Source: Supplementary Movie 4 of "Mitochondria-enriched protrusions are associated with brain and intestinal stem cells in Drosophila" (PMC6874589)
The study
The authors look at neural stem cells in the brains of young Drosophila larvae, using electron microscopy, fluorescence microscopy and live imaging. They also feed some larvae the microtubule-stabilizing drug Taxol and compare them with untreated controls.

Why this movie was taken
It is an untreated (no Taxol) control, showing one activated neuroblast (label NB; a neural stem cell that has left quiescence) in mitosis, to be compared with Taxol-treated neuroblasts. The brain was dissected from a live larva hatched on normal food and imaged by confocal microscopy. The insc-gal4 driver expresses EB1-EGFP (label EB1), which binds the plus ends of growing microtubules, and CD8-GFP, which marks cell membranes. Both are green fluorescent proteins and appear together in a single greyscale panel, so brightness alone does not separate them. Scale bar 3 µm. No clock is printed, and the frame interval is not given in the text available.

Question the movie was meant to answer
How do microtubules behave over time in an untreated neuroblast during mitosis?

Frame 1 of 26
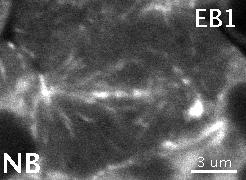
This is a dividing neuroblast in a dissected larval brain, a stem cell that has left quiescence and normally divides asymmetrically, renewing itself and budding off a smaller daughter. To divide, it builds a spindle from two centrosomes. Microtubules grow outward from them, plus ends leading, and switch between growth and shrinkage; this lets them search for kinetochores, overlap with opposing fibres and reach the cortex. EB1 binds only where tubulin is being added, so it reports growth rather than all microtubule polymer. CD8-GFP outlines membranes in the same channel, so shape and location must help tell the two apart. The untreated cell sets the baseline for Taxol, which suppresses this turnover.

The neuroblast already appears to have a spindle-like array. Short streaks fan from a bright focus at one side of the cell, probably a centrosome with its astral microtubules, while a beaded track runs from it into the cell middle, as expected of a bundle carrying several growing ends. A compact bright body about 10 µm away is probably the opposite pole, with a few fainter streaks leading toward it. The thick bands below that body are more likely membrane. Chromosomes are unlabelled, so I cannot fix the mitotic stage, and growth itself needs later frames.

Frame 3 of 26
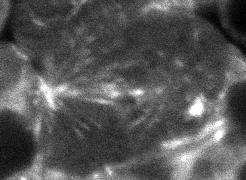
The spindle holds its layout while the microtubules building it turn over. Both presumptive poles stay where they were, yet the EB1 pattern between and around them is redrawn from one frame to the next. Streaks fanning from the left pole into the cytoplasm reach farther out in the second frame, then give way to a few short ones. That fits astral plus ends growing outward, losing EB1 when they pause or shrink, and being replaced by new growth. Sideways drift out of the focal plane could also remove a streak, so I cannot call individual catastrophes.

The central track also changes: its beads merge into a nearly continuous band, then separate again, with a distinct second fibre just beneath. Several microtubules are therefore probably growing along each bundle, out of step. The beaded line leading to the right pole fades, but the compact body itself persists, supporting its identity as a centrosome. Without a frame interval, growth speed cannot be given.

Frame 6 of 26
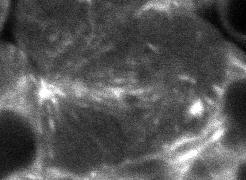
The neuroblast keeps its two presumptive poles in place and sends fresh plus ends outward from them. Below the left pole, an EB1 streak first touches the pole, then lies progressively farther away along the cell's edge, ending as a separate short comet. Another in the lower cytoplasm shifts outward over successive frames before fading. These ordered steps support astral growth from that pole better than flicker alone. The pole also changes from a slanted streak to a compact focus with short spikes, probably because new microtubules leave it in different directions.

Near the right pole, small spots and then short streaks appear toward the cortex, so that aster seems active too, though sparser in this plane. Along the central bundle, the lower fibre disappears and the EB1 becomes more diffuse, yet a bright patch stays near mid-cell. Plus ends may be concentrating there, perhaps near kinetochores or overlapping fibres. I see no pole separation or furrow, so anaphase onset is not evident.

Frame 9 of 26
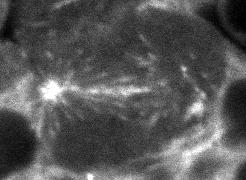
The left aster is sending out repeated rounds of growing microtubules, and its pole now carries more EB1. Several spokes radiate from it at once, then most fade. The one along the cell's edge below the pole lengthens away from it over successive frames before dimming, as expected of plus ends heading for the cortex. Meanwhile the pole becomes larger, brighter and rounder, with short spikes on all sides. More microtubules are probably starting there, although a better-focused centrosome would look similar. The pole also edges about half a micrometre inward while the right one holds still, which could reflect shifting astral forces or a slight tilt.

The central bundle is growing too. One EB1 bead advances about 1 µm toward mid-cell over the three frames, and another nearer the pole moves about 0.5 µm per frame before they blend into a nearly continuous fibre. Plus ends of left-pole microtubules moving along the bundle would do this. The innermost bead scarcely moves, so growth there is probably limited.

The right aster is more active than it looked: a chain of EB1 streaks suddenly links its elongating body to a spot almost 3 µm away. There is still no furrow.

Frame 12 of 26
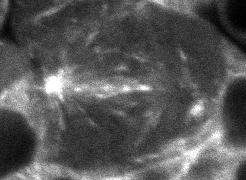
The left centrosome keeps feeding growth into its aster while a central spindle fibre holds a fixed end. Below the pole, a short EB1 spike lengthens outward by about 0.6 µm per frame, and a fresh spike has followed it at the pole; a comet in the lower cytoplasm also moves steadily away. Ordered outward steps like these again point to plus-end growth. The pole itself shifts by nearly half a micrometre, mostly sideways to the spindle, so the spindle axis turns by about 3°. Uneven astral forces or a tilt could do that.

Along the central fibre, the continuous EB1 breaks into beads, but its bright inner end stays at nearly the same place, just under 6 µm from the pole. A freely growing tip should have moved on, so this fibre is probably anchored, perhaps at a kinetochore, where growth can balance poleward flux. Successive tips stopping there would look similar.

The right aster's chain fades, then a spot reappears beyond its outer end while the pole stays compact. The left pole remains much brighter. Fly neuroblast centrosomes differ strongly in activity during interphase, and the weaker one matures only on entering mitosis (PMC7433902), but polarity is unmarked here and focus may contribute. There is still no pole separation or furrow.

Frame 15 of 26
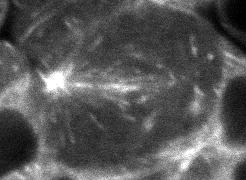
The left aster keeps renewing its microtubules while the central spindle bundle loses growth at its inner end. From frame 12 to 15, the left pole changes from a round focus to one with spikes toward the nearby cortex and the upper cytoplasm, so new plus ends are probably leaving in those directions. The long EB1 streak below it detaches, shifts outward and dims, consistent with growth that pauses, ends or leaves the focal plane.

The central bundle merges into one band, then its bright end draws back by just under a micrometre while the pole barely moves. That weakens my earlier idea of a firmly fixed end: growth may have stopped there, leaving unlabelled polymer, or the fibre may have shortened or tilted. Short EB1 streaks now splay below the bundle, probably growth in neighbouring spindle fibres.

The right pole dims but sprouts a short spike, and spots appear between it and the cortex, so it is probably still nucleating. Pole spacing is steady and no furrow appears, giving no sign of anaphase.

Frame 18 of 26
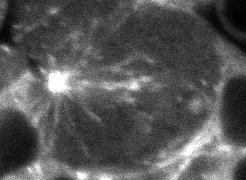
The central spindle bundle regains growing plus ends at its inner end, while the opposite half-spindle sends a growing end toward it. After the drawback seen earlier, a bright EB1 spot appears on the bundle and then moves inward by about 0.3 µm per frame, with fainter signal ahead of it. Plus ends advancing along the bundle fit this best, so the earlier retreat was probably a passing lapse rather than lasting shortening. From the right pole's side, a small arc of EB1 moves about 1 µm toward mid-cell and dims as it nears the bundle, probably plus ends belonging to the right half. Above the bundle, scattered streaks become a faint bowed track, probably an outer spindle fibre.

Below the left pole, one comet advances outward and dims. Beside it, a streak fills back to the pole without its far end advancing, so later microtubules may be growing along the same path. New faint spokes then fan toward the lower cortex.

The right pole fades to a diffuse patch without moving. Nearby membranes are changing outline as well, so it is probably slipping out of focus; that alone need not mean less growth there. Pole spacing hardly changes and no furrow appears, so anaphase is still not evident.

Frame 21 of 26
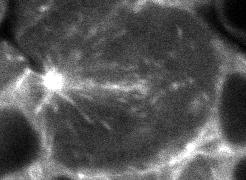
The left centrosome releases a strong burst of growth toward the nearby cortex. Its lower edge first sprouts a thick EB1 stub, which a frame later is a longer, thinner spike about 1 µm farther out, so several plus ends probably started together. Toward the lower cytoplasm, a detached EB1 streak creeps outward while a second lengthens from the pole behind it on the same line. That supports the earlier idea that successive microtubules share a path.

Short streaks also appear in the upper cytoplasm on the right pole's side, perhaps astral ends from that pole, although it stays diffuse and their origin cannot be traced.

The central bundle keeps its inner end near mid-cell. Beyond a gap of 1–2 µm, EB1 spots brighten in line with it, probably growth in the opposite half-spindle; unlabelled chromosomes might occupy the gap.

The left pole drifts a few tenths of a micrometre toward its cortex, as astral pulling or tilt could cause. With no furrow, this is too little to indicate anaphase.

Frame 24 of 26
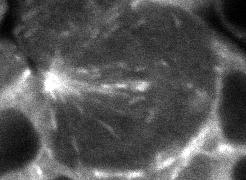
The left centrosome shifts its visible growth from the nearby cortex toward the lower cytoplasm and the spindle. The thick cortical spike fades within two frames, too quickly for a lasting bundle, so its plus ends probably stopped growing or left focus. Below the pole, one EB1 streak moves down along the cell's side, while another advances well over 1 µm toward the lower cortex with a fainter comet ahead of it. The diagonal streak farther in creeps at little more than half that pace, and its link to the pole fades, so growth rates or tilts differ between neighbouring astral microtubules.

The pole itself opens into a cone facing the spindle. The central bundle briefly forks, then gathers bright EB1 at an inner end that stays put near mid-cell. This again favours plus ends held or repeatedly stopping there, perhaps at kinetochores. Behind that end, an EB1 bead shifts about 0.6 µm toward the left pole. It may mark ends of opposite-pole microtubules growing into this half, though separate beads lighting in turn could mimic that. EB1 spots now trace the outer fibre above.

The in-line spot beyond the gap fades, but others appear about 1 µm nearer the right pole, so growth continues in that half. With no furrow or clear pole separation, there is still no sign of anaphase.

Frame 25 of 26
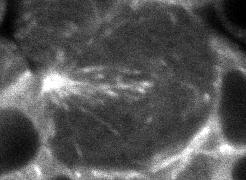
The spindle half built from the left centrosome now carries growing plus ends along several separate fibres. EB1 at the pole tapers further into a cone facing the spindle, and the central track splits: one branch angles downward partway along, while the inner end divides into two tips still near mid-cell. Neighbouring fibres, perhaps ending at different kinetochores, would explain tips sharing that limit. The scattered spots on the outer fibre give way to longer streaks, so growth there has probably increased or come into better focus.

The left aster also turns over: short spokes appear beneath the pole, the lower comet creeps about 0.3 µm outward, and the streak along the cell's side is lost. The diagonal streak becomes a thin line traceable back toward the pole with its far end nearly unmoved, again fitting later growth along a shared path.

A compact spot and a faint arc emerge beside the right pole. The spot lies about 0.8 µm closer to the cortex than the pole had been before it blurred, so it may be a comet reaching outward rather than the centrosome back in focus; a shifted centrosome is also possible. One frame cannot settle this, so pole spacing is now uncertain. The central fibre ends have not drawn back toward the left pole and no furrow appears, so anaphase is still not evident.

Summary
A mitotic neuroblast builds its spindle from two centrosomes, and its microtubules constantly turn over while the overall layout persists. EB1 marks only growing plus ends. No interval is given, so times are frame numbers. From frame 1, streaks fan from the left pole, with a beaded central bundle and a compact presumptive right pole about 10 µm away. Throughout, astral EB1 streaks move outward from the left pole at roughly 0.4 µm per frame, fade and are replaced. On the central bundle, a bead advances toward mid-cell in frames 6–9. The bundle's inner end sits just under 6 µm from the left pole, draws back by frame 15, advances again from frame 16, then holds near its old limit. EB1 from the right half moves toward mid-cell in frames 15–18. Frame 21 brings a burst toward the nearby cortex, gone by frame 23. By frame 25, growth fills several fibres in the left half-spindle. Pole spacing falls gently to about 9.2 µm by frame 18, then becomes hard to measure as the right pole blurs. No furrow appears. The cell is probably in prometaphase or metaphase, though chromosomes are unlabelled.

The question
The movie answers this partly. In this untreated neuroblast, microtubules stay dynamic: plus ends repeatedly leave the left centrosome, move outward and disappear, while spindle fibres gain and lose growing ends within a stable bipolar frame. The fine EB1 pattern of the spindle is almost wholly replaced within about twelve frames. In the paper's Taxol-treated mitotic neuroblast (Movie 6) it hardly changes over the same number of frames, although frame intervals may differ and each movie shows one cell. Growth speed and lifetime in seconds cannot be given. Shrinkage is not seen directly, because EB1 leaves ends that stop growing and focus changes can mimic loss. The right pole's fading in particular is probably loss of focus, since surrounding membranes change outline too. Division is not followed to completion.

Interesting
First, central beads advance at about 0.2–0.3 µm per frame, slower than astral streaks, and the inner end returns to the same limit, beyond the midpoint between poles. They could be kinetochore fibres in an unequal spindle, which fly neuroblasts have at metaphase (PMC5680339), or fibres overlapping the opposite half. Confidence is moderate for the limit, low for the cause. Kinetochore, chromosome and Feo (PRC1 homologue) markers would distinguish these.

Second, some EB1 moves the other way: from the right half toward mid-cell (frames 15–19), and along the left bundle toward the left pole (frames 21–24). Microtubules from the right pole may grow into the left half. Confidence is moderate for the first movement and low for the second. Faster imaging with photoactivated tubulin near one pole would test it.

Third, successive EB1 streaks seem to share one astral path (frames 18–25). New microtubules could grow along older ones, or old ones could be rescued. Confidence is moderate for the shared path and low for the mechanism. Faster imaging with labelled tubulin, with and without augmin, would help.

